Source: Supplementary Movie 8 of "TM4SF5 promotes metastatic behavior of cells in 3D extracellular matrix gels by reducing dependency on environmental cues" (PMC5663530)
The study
The authors embed human cancer cells in 3D extracellular matrix gels and ask what the four-transmembrane glycoprotein TM4SF5 does to their behaviour. They compare SNU449 hepatocellular carcinoma cells carrying a control retrovirus (SNU449Cp, lacking TM4SF5) with cells carrying a TM4SF5 retrovirus (SNU449Tp).

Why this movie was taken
It is the TM4SF5-expressing half of a pair with the control spheroid. One SNU449Tp spheroid, made in a hanging drop, sits in a 3D collagen I gel (2.5 mg/ml) at 37°C and 5% CO2. Single panel, transmitted-light DIC, no fluorescent marker. Stated sampling is 30 min per frame for 30 h; the file holds more frames than that implies, many repeated. The printed clock runs from 00:00 to 001:06:00, apparently days:hours:minutes (30 h). Scale bar 100 µm.

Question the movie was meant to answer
How do the size, outline and edge of a TM4SF5-expressing spheroid behave over time in collagen I gel?

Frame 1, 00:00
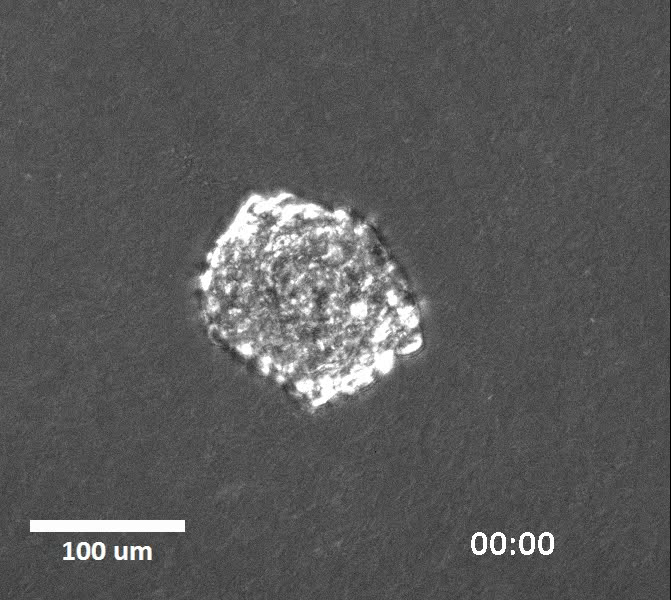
The spheroid is a compact colony of SNU449 hepatocellular carcinoma cells, held together by cell-cell adhesion and now enclosed in a collagen I network that its surface cells can grip. In such gels, rim cells generally bind fibrils through integrins and pull with actomyosin; depending on the balance between cohesion and traction, a spheroid can compact, spread, or release invading cells, with proteases often opening the matrix. These cells carry TM4SF5, a tetraspanin-like membrane glycoprotein that in other work associates with integrins and growth factor receptors and promotes FAK signalling, loss of epithelial character and invasion. The experiment asks whether its expression alters that balance at the spheroid's edge.

At time zero the cells form a single cohesive mass about 140 µm across, too densely packed for most inner cell borders to be resolved. Rounded cells bulge slightly from the rim, and one at a corner stands out individually, but no cell has clearly left and no long protrusions reach into the gel. The angular outline probably reflects how the aggregate packed in the hanging drop or was handled during embedding. The surrounding collagen shows no obvious aligned tracks, so there is no visible sign yet of strong traction, though DIC at this scale could miss fine fibrils and thin protrusions.

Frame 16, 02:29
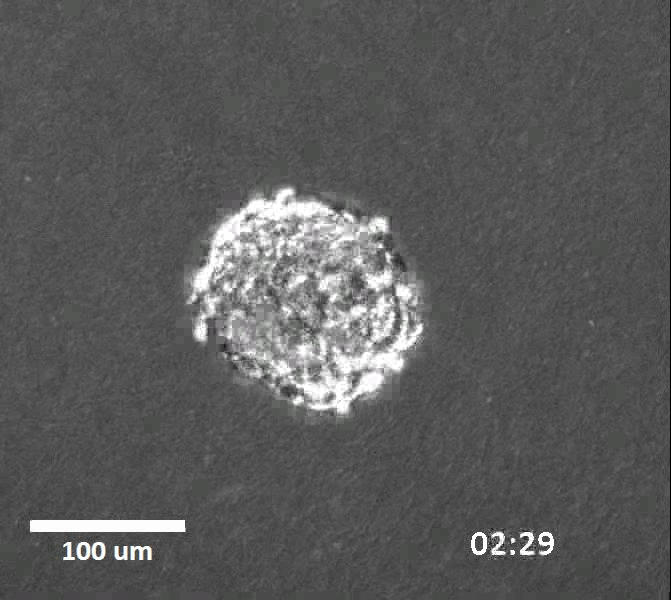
The spheroid is rounding up and filling out while its surface cells become more active. The angular corners present at embedding soften mostly within the first 90 minutes, leaving a nearly circular outline about 145 µm across. The short axis grows by roughly 10 µm and the long axis by less, so the projected area rises by 10-15%, much of it in the first hour. Rounding is expected when cohesive cells under cortical actomyosin tension minimise their exposed surface, but tension alone would not enlarge the aggregate. Its packing is therefore probably loosening too, or it is flattening in the gel; recovery from handling or a tilt out of plane could also contribute.

At the same time, individual rim cells or large blebs push out as distinct knobs, notably on the flank opposite the original corner cell and along the upper rim, making the edge bumpier. That corner cell stays prominent for about two hours, then becomes harder to separate from the rim. The knobs may mark local loosening of surface cells, but none has detached and no elongated protrusion enters the gel, so this is not yet invasion. Compression blurs the interior too much to follow cell movements there.

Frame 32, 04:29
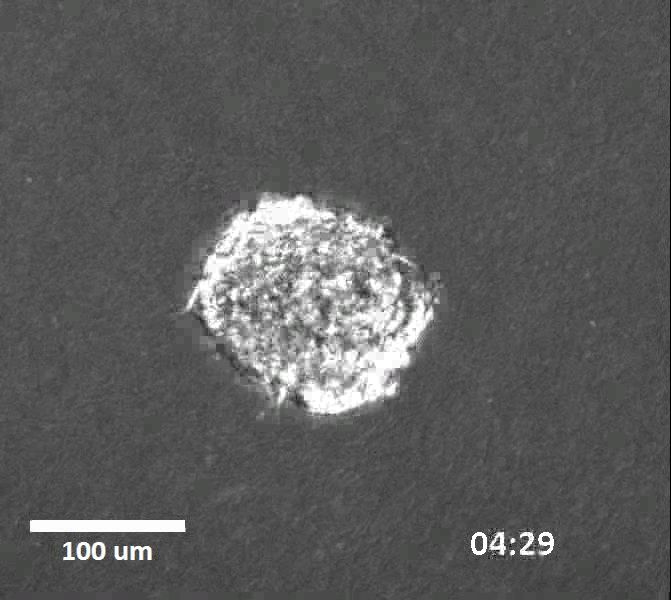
Rim cells are switching from rounded bulging to gripping the matrix. By 02:59 the first thin, pointed protrusions reach into the collagen, one on a flank and a shorter one along the lower rim. Both stay at roughly the same sites to 04:29, which fits anchored, actin-based extensions better than transient blebs. The flank protrusion is longest around 03:29, about 10-15 µm, then becomes shorter and thicker, perhaps as its cell pulls on fibrils or moves into it. A slender cell or cell edge now runs along the rim to that tip.

Meanwhile, many of the rounded knobs flatten into the rim, so they were more likely surface cells before spreading than cells about to detach. The opposite flank bulges outward by 5-7 µm into a ragged edge, while the flattening knobs draw the first flank in by a similar amount, so the spheroid's width and projected area hardly change: its surface cells are redistributing rather than spreading. Integrin-FAK signalling, which TM4SF5 can promote in other work [PMC5385246], could drive this, but no cell has left and the core stays cohesive.

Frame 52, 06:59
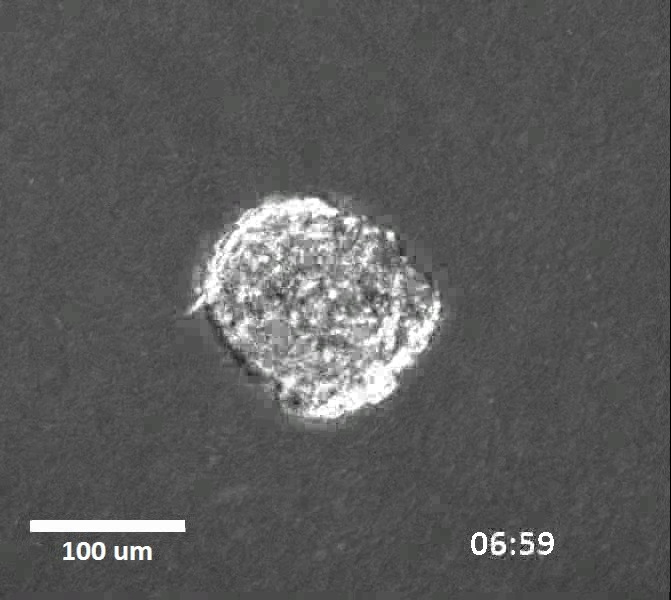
The spheroid's surface cells are flattening into a smoother, more continuous covering, and matrix probing has narrowed to one main site. Knobs along the upper rim merge into a thin, layered band by 05:59, and the lumps on the lower rim flatten mostly after 06:29. This fits surface cells spreading over their neighbours, with cell-cell adhesion and cortical tension keeping them in the mass.

The flank protrusion shortens and curls at 04:59, then extends again from the same place to about 10 µm by 06:59. Its cell probably cycles between actin-driven extension and retraction without gaining a hold firm enough to move out. The lower-rim protrusion thins and is no longer distinct by 06:29, so the earlier suggestion that both were anchored holds at best temporarily for this one.

The opposite flank sharpens near 05:29, then rounds again. Overall size barely changes and no cell leaves, so TM4SF5-expressing cells are probing the collagen here without invading it.

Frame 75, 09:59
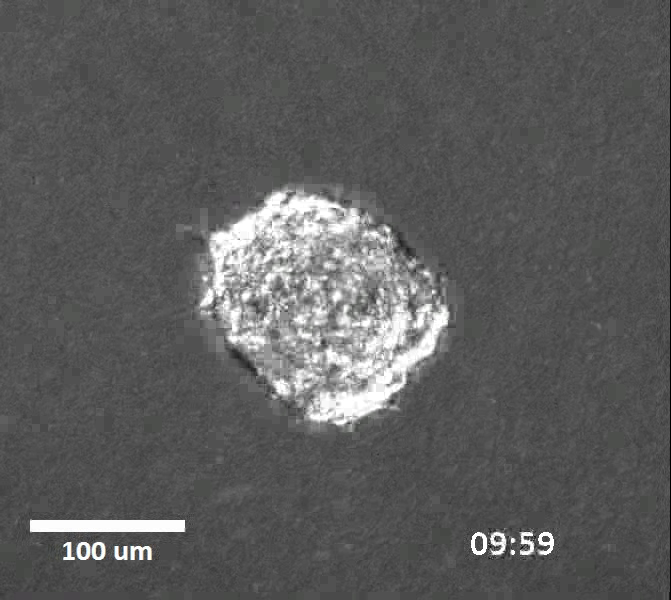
The spheroid's surface cells are redistributing their grip on the collagen, so the smooth covering seen at 06:59 becomes angular again. The long-lived flank protrusion stays extended until about 08:59, then shortens to a stub by 09:29, and its cell remains in the mass. This supports cycles of extension and retraction over a lasting hold.

Before it shortens, a new site forms farther up the same flank: a small bump at 07:59 grows into a stable corner by 08:59. The rim between corner and stub is drawn slightly inward, as would be expected if actomyosin tension were pulling between two matrix attachments. Fine spikes also appear along the lower rim from about 08:29, so the narrowing to one main probing site was temporary.

The spheroid lengthens by about 6 µm from upper to lower rim while its width barely changes, and its projected area gains roughly 7%, perhaps through slight spreading of rim cells, with growth also possible. No cell detaches, so cohesion still outweighs invasion.

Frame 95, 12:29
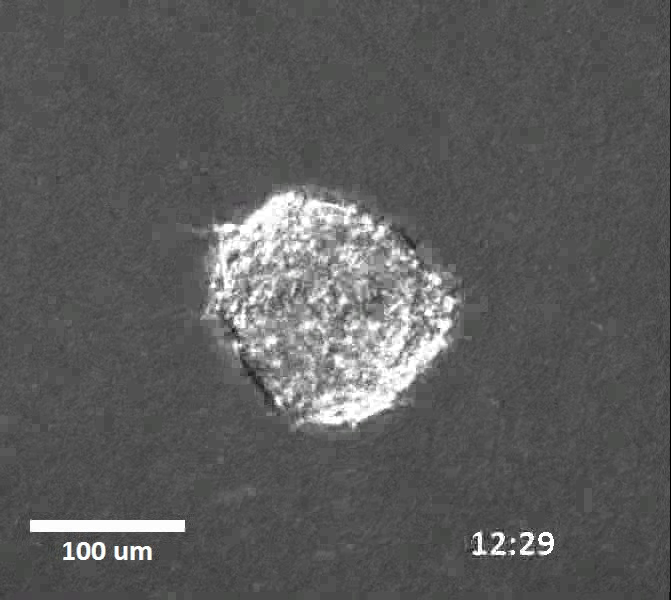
The spheroid's rim cells are concentrating their grip on the collagen at a few corners, with the edges between them pulled flatter. At the upper flank corner that formed by 08:59, a cell holds a thin process of roughly 15-20 µm straight out into the gel. It is faint at 09:59, distinct by 10:59 and still there at 12:29, when its base looks broader. Persisting at one site for over two hours suggests a firmer integrin-based attachment than the earlier stub had; that stub dwindles to a ragged edge.

The opposite flank pushes out into a blunt, bumpy point from 11:29, while the layered lower rim on that side loses its notch and smooths. Rounded knobs appear on the lower rim below the stub around 11:29, then flatten, leaving a nearly straight edge by 12:29. They were probably blebs or surface cells respreading under cortical tension.

Overall size barely changes and no cell leaves, so the cells are probing the matrix while cohesion still holds.

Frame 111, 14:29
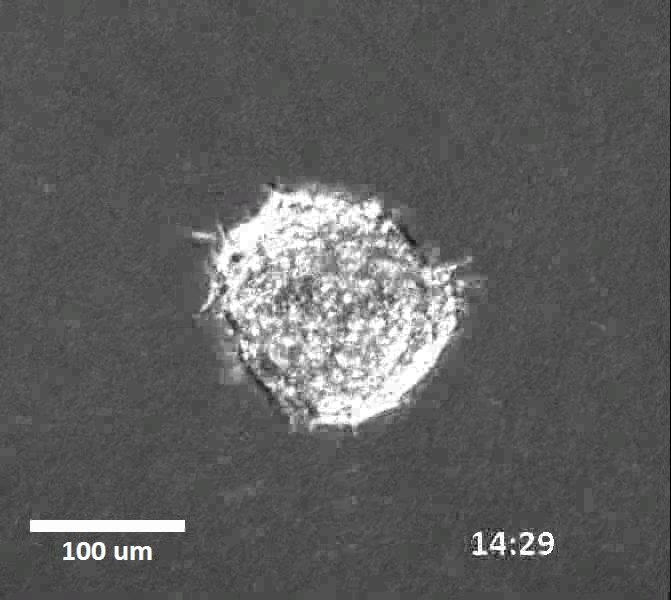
The spheroid's rim cells are now gripping the collagen on both flanks. On the blunt, bumpy side, a cell extends a thin process just above the point by 13:29. It is still there at 14:29, reaching roughly 20 µm, with a fainter spike beside it, so that bulge probably prepared a site for actin-driven extension.

At the upper flank corner, the older process keeps its position, now over three hours after it became distinct, and looks thicker at 14:29 with a second short spike at its base. This strengthens the case for a lasting integrin-based hold. Lower on that flank, where the stub had dwindled, a curved process reappears by 14:29, so that region was only temporarily quiet. The upper rim also sharpens into a small corner.

Between these sites, the lower rim beneath the newly active flank becomes a smoother, straighter band, consistent with surface cells stretched under actomyosin tension. Overall size barely changes and no cell leaves: probing has increased without clear invasion.

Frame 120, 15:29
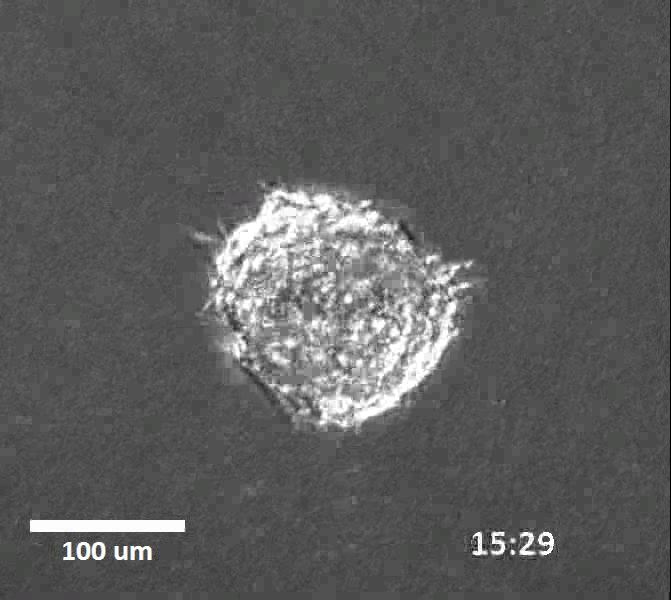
The rim cells are keeping their hold on the collagen at two flank sites while giving up a weaker one. On the newly active flank, the process seen at 14:29 persists. The fainter spike beside it becomes a distinct second process by 15:29, so two or more thin extensions now fan out from one small area, probably because actin-driven extension continues where the cells already have adhesions. On the opposite flank, the upper corner process stays in place but looks thinner. The curved process below it shortens to small spikes by 14:59, so its return was brief.

Meanwhile, the lower rim beneath the active flank loses its taut, straight edge and becomes rounder, with separate layers visible by 15:29. Its surface cells may have relaxed or shifted over one another, which suggests the stretching inferred earlier was temporary, although a small focus change could also reveal layers. A small knob forms on the lower part of the other flank. Spheroid size is essentially unchanged and no cell leaves, so cohesion still holds.

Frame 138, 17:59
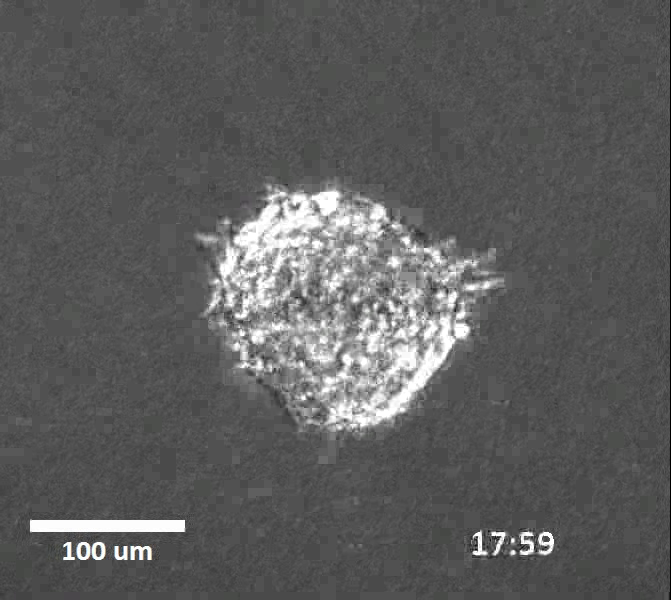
The active flank has become the spheroid's main site of outward growth into the collagen. Its fan of processes reaches farther, with the longest tip advancing steadily by about 15 µm and the supporting rim drawn into a blunt cone. Several nearly parallel processes, distinct by 16:59, persist to 17:59. This fits continued actin-driven extension on lasting integrin-based attachments, with cell bodies perhaps starting to shift outward behind them.

As the cone advances, the lower rim beneath it straightens again from about 16:29 into a taut band. Tension from the new attachments probably stretches the surface cells, so the relaxation noted at 15:29 was brief. A rounded knob appears where this band meets the cone at 17:59, perhaps a bleb or a loosened cell.

On the opposite flank, the older corner process holds its site but shortens, and the lower edge turns slightly concave. Protrusion is therefore becoming lopsided, yet no cell has detached and the main body keeps its size.

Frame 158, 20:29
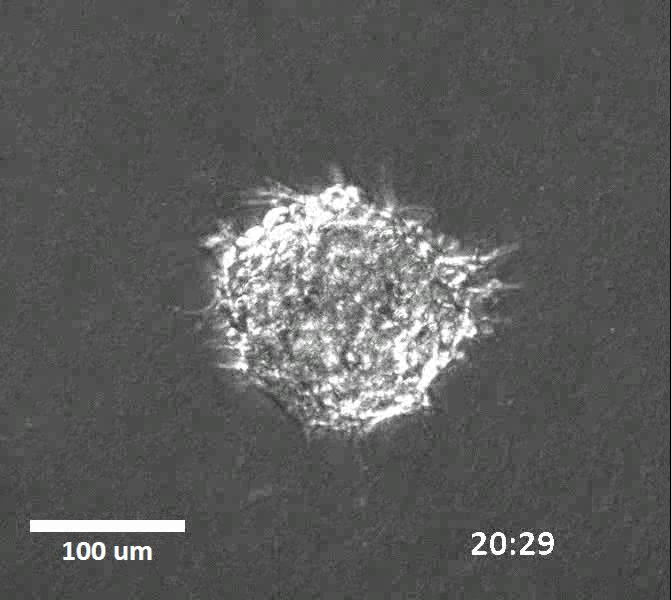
The rim cells are extending protrusions around much of the spheroid, so the lopsided activity noted at 17:59 is giving way to broader probing of the collagen. A parallel fan of processes emerges on the upper rim by 18:59 and lengthens to about 20 µm by 20:29. On the older flank, a thin curved process appears by 19:59, with more spikes below it, and fine spikes rise from the top by 20:29. Some may be older than they look, because the 20:29 image is sharper.

The matrix has also been pulled. The gel texture, frozen by compression for most of the movie so far, is legible again by 20:29. Once a sideways drift of the whole scene is removed, it lies about 5 µm closer to the spheroid on all sides than at 00:59. Tumour spheroids can contract collagen in this way [PMC7192581], so the rim's attachments probably carry load, though when the pulling began cannot be seen.

The cone keeps its hold: its processes persist, separate into two diverging groups, and gain only about 10 µm, so no cell body clearly follows them out. The knob beside it breaks into smaller bumps by 18:29. The taut lower band holds until about 19:29, then bends into a corner by 20:29, perhaps as a new attachment redirects actomyosin tension. The body's projected area grows by about 7%, but no cell detaches.

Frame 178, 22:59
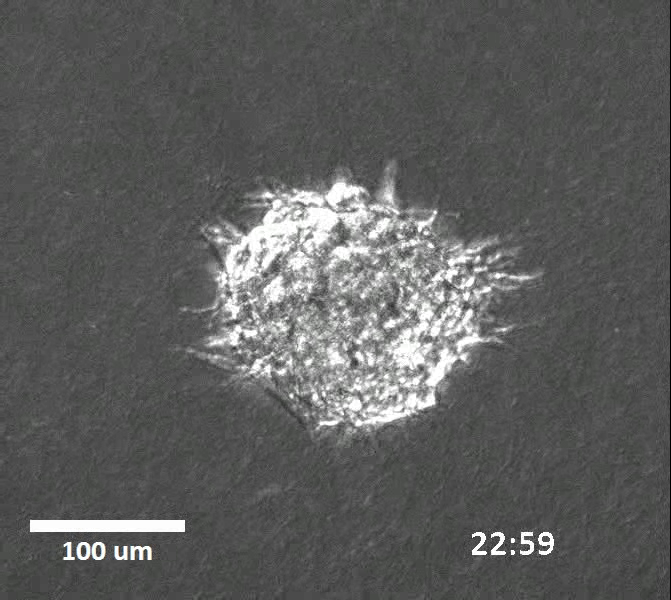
The rim cells are turning scattered probes into broader, longer-held extensions, now on both flanks and at the top. In the cone, the longest process advances about 15 µm, mostly after 21:29. The spaces between the process bases fill with granular cell material, so cell bodies may be starting to follow, which was not evident at 20:29. A separate process just below the cone is distinct by 21:29 and persists.

On the opposite flank, short spikes on the lower part gather into a pointed bundle by 21:29 and reach about 20 µm farther out by 22:59, while the curved process above holds its site. A broad process at the top thickens, and a thin one forms beside it by 22:29.

The lower corner noted at 20:29 persists, with straight or slightly concave rim on either side, supporting actomyosin tension between matrix attachments. The surrounding gel creeps a further 0.7 µm or so toward the spheroid, which also fits continued pulling. The body itself widens, mainly along the axis through the cone, by about 10 µm, and its projected area gains another 6%, so rim cells are filling outward even as they draw the matrix in. No cell detaches, so this is perhaps early collective outgrowth, not yet dissemination.

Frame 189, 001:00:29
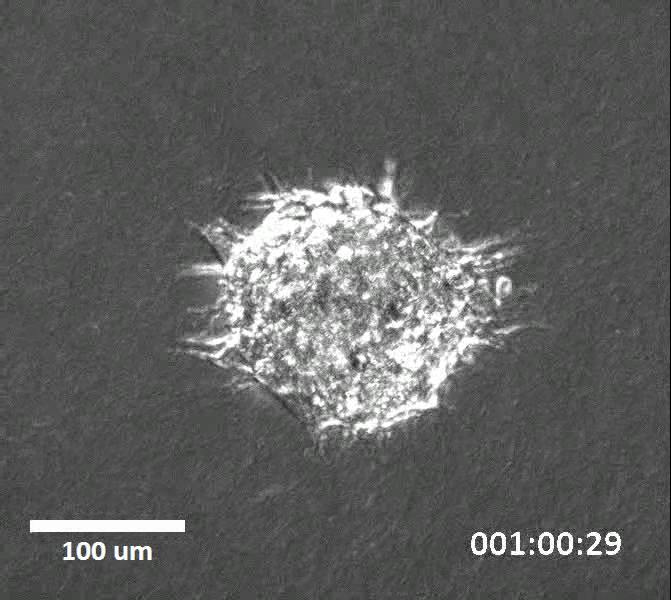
The cone's leading extension has failed, and its cell has probably rounded up. The longest process pulls back by about 20 µm within the first half hour, faster than it grew, as expected if its integrin-based hold released and actomyosin contraction took over. A ring-like rounded body appears at that spot by 23:59, and by 001:00:29 it sits just off the rim, roughly 10 by 15 µm. It could be a small rounded cell, a large bleb or a shed fragment. It is the first candidate for detachment, but a thin or out-of-focus link cannot be excluded. The retraction weakens the 22:59 idea that cells were advancing behind this process, though neighbouring processes hold.

On the opposite flank, straight paired processes emerge from 23:59 and reach about 25 µm, while the curved one fades and the lower bundle persists. A knob at the top splits into smaller bumps, then flattens. The taut lower edges and main body keep their shape, so protrusions turn over while the core stays cohesive.

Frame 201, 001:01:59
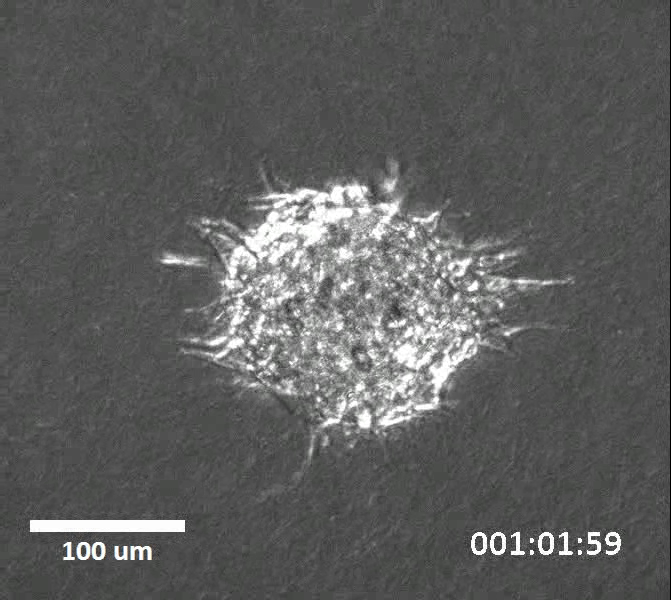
A rim cell in the cone rebuilds its leading extension where the previous one collapsed. By 001:00:59 the ring-like body is gone and a short process occupies its place. The tip then advances steadily, ending about 40 µm beyond the body's former outer edge by 001:01:59. The body was therefore probably a transiently rounded bleb or cell end that respread, so the detachment raised at 001:00:29 now looks unlikely.

At the lower rim, a cell sends out a curved process from 001:00:59, which runs roughly 35 µm into the gel by 001:01:29. Its faint outer end then meets a streak already lying in the gel and bends along it. That streak was faintly present at 00:00 and has since shifted with the gel texture, so it is probably a matrix feature, such as a collagen bundle, that guides the process.

On the opposite flank, the straight paired processes shift outward by about 15 µm while their bases fade. They could be thinning or tilting out of focus, so separation is uncertain. The body keeps its size and most other processes hold: the cells' reach grows without clear dispersal.

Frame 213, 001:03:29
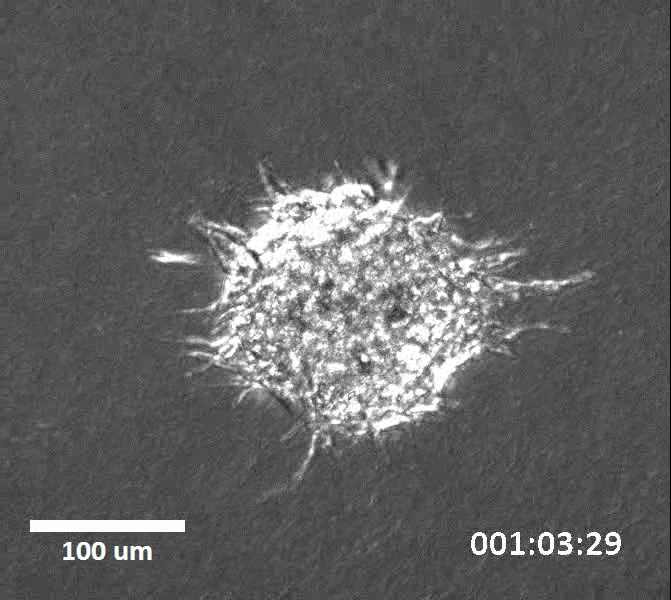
The spheroid's rim cells are consolidating their longest extensions, while one elongated element now lies clear of the mass. In the cone, the rebuilt leading process advances about 10-15 µm more and becomes thicker and beaded with a bent tip. Actin-driven growth probably continues there, with cytoplasm filling in behind it, though no cell body has visibly moved out. The curved process at the lower rim keeps its reach but thickens near its base, so it is a real cell extension with a lasting hold.

On the opposite flank, the streak left by the paired processes shifts outward by about 7 µm, now spindle-like and roughly 15 µm from the rim. Its continued movement strengthens the case for a separating cell or fragment, but a link out of focus remains possible. The lower bundle there splays into shorter spikes, and new hooked spikes appear beneath it and fine ones at the top. The core stays cohesive and its size is steady.

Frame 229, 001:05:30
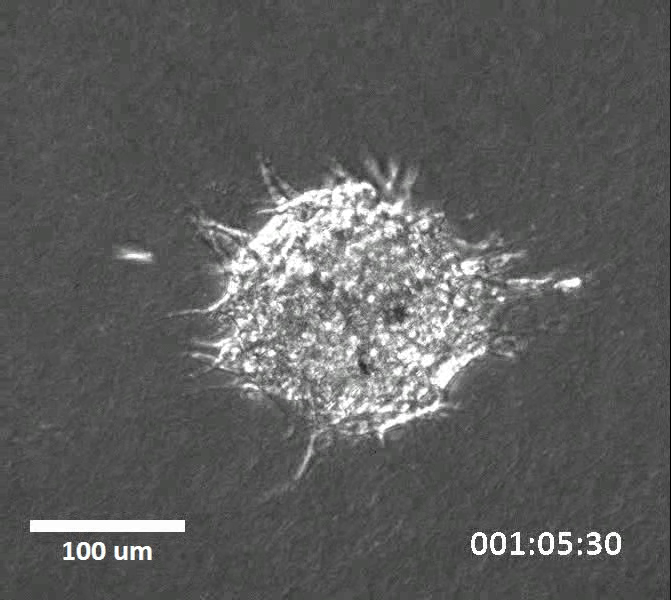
A separated cell, or a sizeable fragment, now moves away from the spheroid. The spindle-like element first stretches outward by 04:30, then draws in its rear within about half an hour, moving roughly 25 µm outward overall and leaving a gap of nearly 50 µm to the rim. Meanwhile the surrounding gel shifts by only about a micrometre, and not outward, so the element is not simply carried by the matrix. Extension followed by rear retraction fits actin-driven migration on collagen with actomyosin contraction, so this is the strongest sign of dissemination so far. An out-of-focus tether still cannot be excluded.

In the cone, the leading process stops advancing, but a dense swelling gathers near its tip from 04:30. By 05:00 a narrow gap separates the swelling from the shaft, and the thin tip beyond it has faded by 05:30. The process below it breaks into a row of beads at 04:00 and largely disappears by 04:30, so it probably lost its hold or fragmented. The leading process may be breaking up in the same way, although cytoplasm moving outward would also swell its tip. Elsewhere, a curved process on the opposite flank lengthens by nearly 10 µm, the upper fan becomes more distinct, and the lower-rim process persists. The core keeps its size: this looks like limited escape, perhaps of a single cell, from a cohesive mass.

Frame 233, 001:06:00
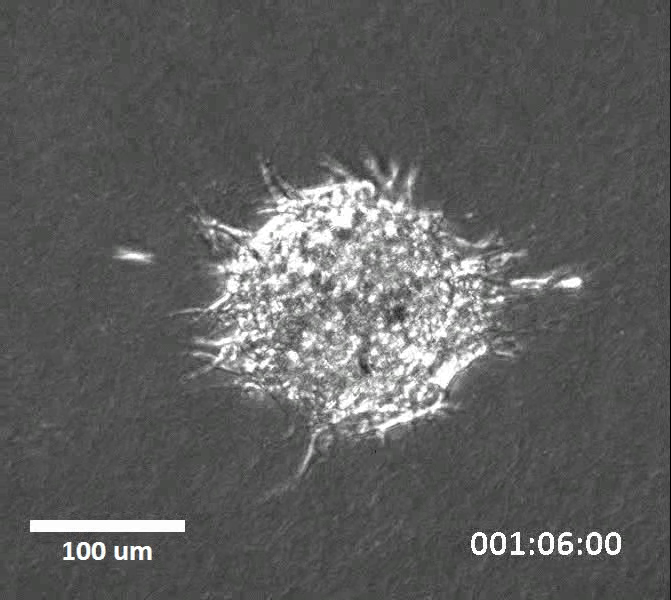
The escaping element and most rim extensions hold their positions over the last half hour. The separated spindle stays nearly 50 µm from the rim, so its movement is intermittent, as in stepwise migration on collagen. At about 25 µm long and very slender, it could still be a fragment rather than a whole cell. A short new stub projects from the rim near where it arose.

In the cone, the swelling remains near the tip while the shaft behind it thickens and its link to the rim looks fainter. This may be cytoplasm collecting outward before a second separation, but a link out of focus is equally possible. Rim cells at the top extend a broader cluster of spikes, so actin-driven probing continues.

Small gains have added up: the body now averages about 180 µm across (roughly 195 by 165 µm), against about 140 µm at embedding, and covers some 75% more area. Most of that gain came before about 23:30, and the size has been nearly level since, perhaps as spreading slowed; proliferation could also have contributed. The outcome is a larger, cohesive, spiky spheroid with at most limited dissemination; attributing this to TM4SF5 requires the control.

